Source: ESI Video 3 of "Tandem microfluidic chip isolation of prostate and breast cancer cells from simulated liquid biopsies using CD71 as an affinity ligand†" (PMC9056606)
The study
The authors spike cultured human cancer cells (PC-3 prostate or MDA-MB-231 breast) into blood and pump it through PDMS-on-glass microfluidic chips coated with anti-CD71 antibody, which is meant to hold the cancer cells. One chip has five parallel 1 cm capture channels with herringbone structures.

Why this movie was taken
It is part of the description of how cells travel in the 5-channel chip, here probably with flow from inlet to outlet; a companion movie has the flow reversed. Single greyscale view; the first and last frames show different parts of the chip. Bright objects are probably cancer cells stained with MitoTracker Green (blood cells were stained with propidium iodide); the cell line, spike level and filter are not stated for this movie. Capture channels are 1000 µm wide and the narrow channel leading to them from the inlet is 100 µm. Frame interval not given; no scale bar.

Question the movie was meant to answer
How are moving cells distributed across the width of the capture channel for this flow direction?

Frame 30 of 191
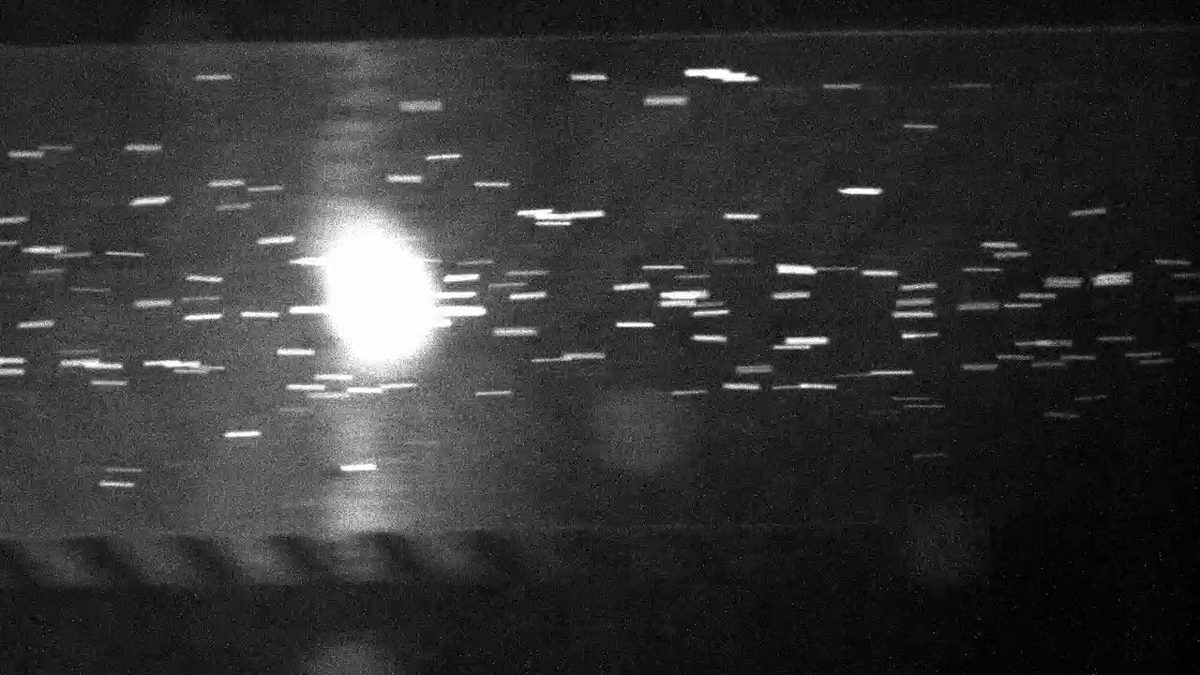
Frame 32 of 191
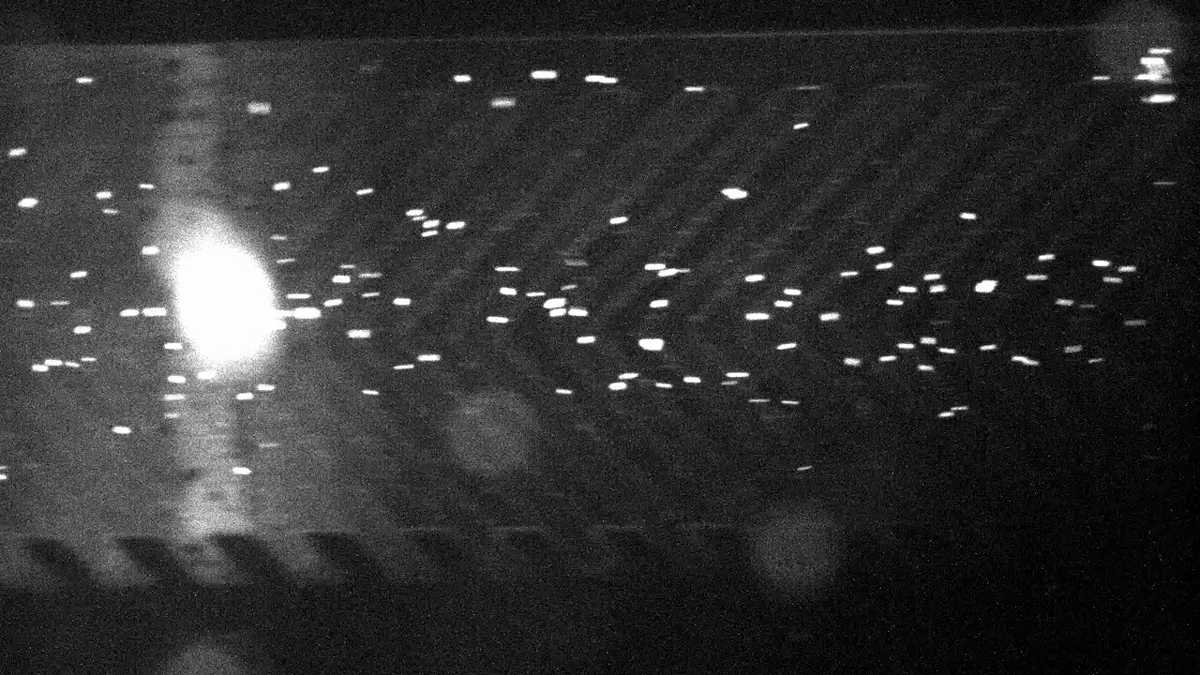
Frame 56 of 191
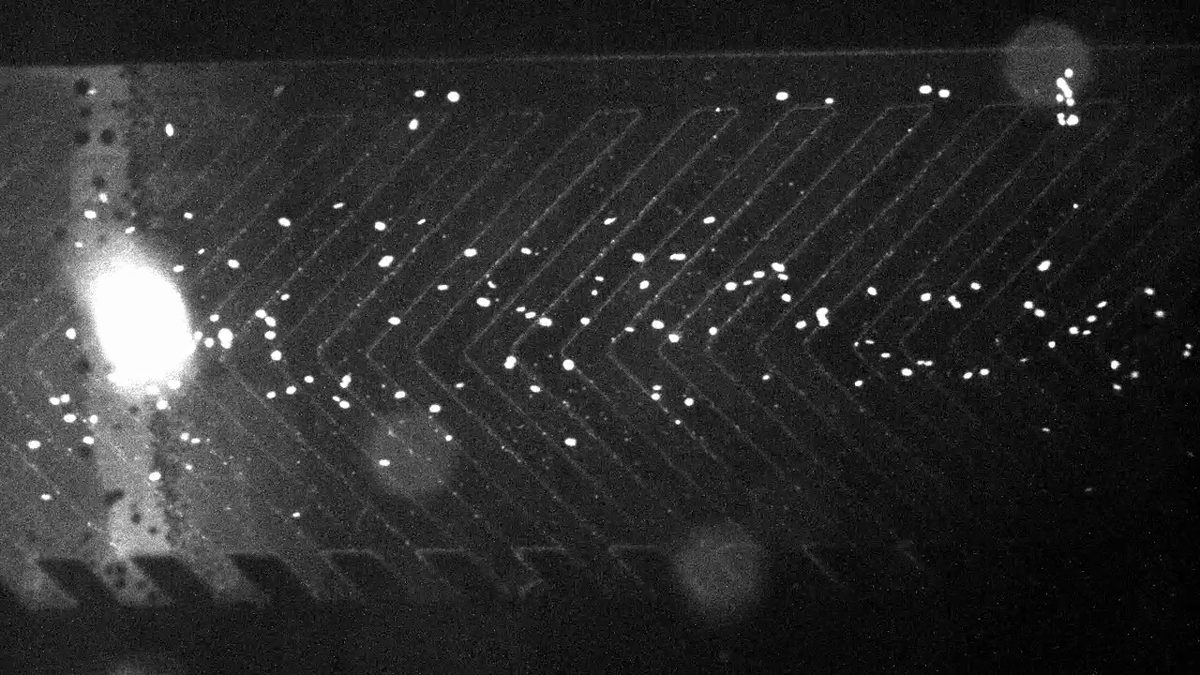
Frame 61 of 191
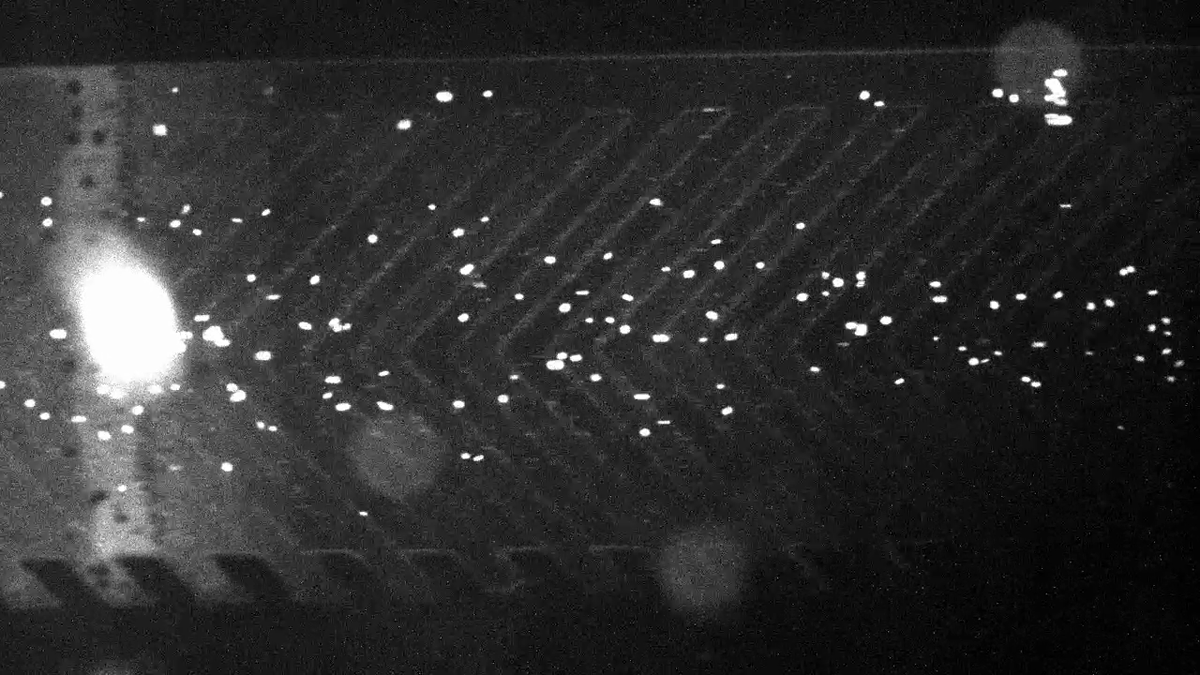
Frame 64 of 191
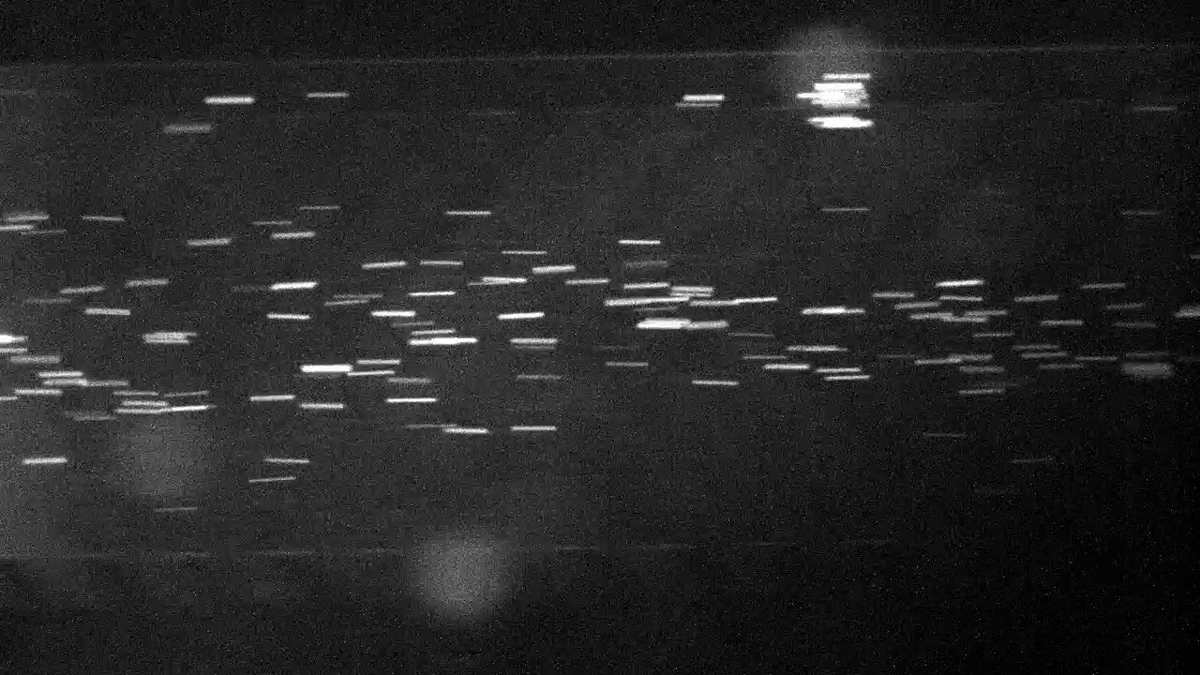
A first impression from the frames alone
An attached clump recruits cells, one after creeping along it. Recorded in the notes: one cell crept about 25 µm along the clump over roughly ten frames and stopped; a second was on the upstream edge when the view paused, then moved about 10 µm inward and stayed. Other arrivals detoured. Inference: creeping before stopping suggests successive weak bonds or mechanical lodging, possibly cell to cell. If held cells anchor later ones, counts of captured cells would include some not bound to CD71 antibody, and capture would become patchy and self-reinforcing.

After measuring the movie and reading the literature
White blood cells creep along a stuck clump
In this chip movie two drifting cells, by the paper's label white blood cells and not cancer cells, crept a short way along one stuck clump and stayed, but all three cells whose meeting with it was filmed throughout slipped past, so self-reinforcing capture is not shown.

The tests that would show recruitment by clumps cannot be run on these movies: stop rate per contact on bare wall, depth of the stopped cells, and blocking or antibody-free controls. What can be counted leans against a strong claim. Of three cells whose whole encounter with the clump was filmed, none was held, and the one followed automatically kept its speed of about 12.5 px per frame.

The movement itself is real. In frames 36-43 a cell on the upstream side of the clump slides about 12 px (about 25 µm), across the flow, at about 1.8 px per frame, while free cells cover a median 13. It stops against two held cells and remains in frames 68-84. Neighbours barely move, so this is not stage drift. A second cell is on the clump's edge at frame 68, shifts about 5 px inward by frames 76-77, and stays; its capture fell in the blurred pan. By hand that is two held of about six arrivals.

The meaning changes. The supplement says SI3, which this file appears to be, shows white blood cells stained with propidium iodide. The concern about inflated cancer cell counts does not follow from this clump; at most it concerns background cells and purity. Commercial blood lysed with water and stained with this dye probably gives leaky cells, so non-specific stickiness is likelier than active adhesion. That is inference; the cause was not tested.

Creeping need not end in arrest. At a larger cluster one cell slows on contact from about 6 to 2-3 px per frame and follows the edge for nine frames without stopping. No stop was confirmed there by tracking, at least six tracks passed, and the rest were ambiguous. Its footprint was flat within each viewing. Rolling round an obstacle in slow flow, with occasional lodging, suffices.

In favour of clump-linked stopping, an arrival detector that recovered 198 of 198 synthetic isolated arrests in eight still windows found just one arrest, the first cell. It cannot see arrivals beside saturated neighbours. The reversed-flow movie had no persistent arrests and few clumps; the washes are weak tests.

The paper does not describe one-by-one recruitment, but reports mixed specific and non-specific binding and clusters held through one member (Fig. 5). The nearest known result is colloid deposition on already deposited particles, with upstream slowing and rolling. What is new is two cells at one clump in this chip: a true but ordinary event.

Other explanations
1) Capture by the antibody-coated wall, the clump only slowing the cell: about 0.2. For: depth unresolved. Against: no isolated bare-surface arrest detected in eight windows; low CD71 on healthy blood cells according to the paper. 2) Lodging on a channel defect under the clump without adhesion: about 0.1. For: the authors attribute antibody-free capture to channel aberrations; the clump sits at groove ends. Against: held cells form an open chain with no visible obstruction. 3) Receptor-mediated cell-to-cell tethering: about 0.05. For: creeping then stopping looks like rolling. Against: probably leaky cells; no blocking control. 4) Stage movement or focus artefact: rejected, because neighbours stay within about 1 px in frames 36-46 while cell 1 moves 12 px.

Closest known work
PMC12369462 (passages opened), nearest: colloids in microfluidic flow deposit on already deposited particles upstream, or at higher flow slow there, roll along the collector and attach at the rear. Same: upstream slowing, rolling, particle-on-particle deposition. Differs: rigid colloids on a pillar or porous medium. PMC3281875 (passages opened): an adherent leukocyte captures colliding tumour cells, with lowered drag. Same: a held cell aids capture. Differs: endothelial setting, downstream side. PMC9056606 (source, opened): capture of pre-formed clusters. PMC6190999 (abstract only): simulated particle aggregation and clogging. Left as new: only that two blood cells did this at one clump in a herringbone capture chip.

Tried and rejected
First arrival scan gave false events from stage drift and glare; repeated on registered still windows with synthetic controls. Tracker: one run saw glare as cells, one returned nothing, and the working version missed cell 1 and made stage-settling and speckle arrests, so it serves for speeds and passages only. Contact count by track at both clumps: few usable tracks, because identities swap between touching cells. No significance test of clump against strip: contacts with bare wall are unknown and the clump was chosen because arrests were seen there. Cluster areas not compared between pauses.

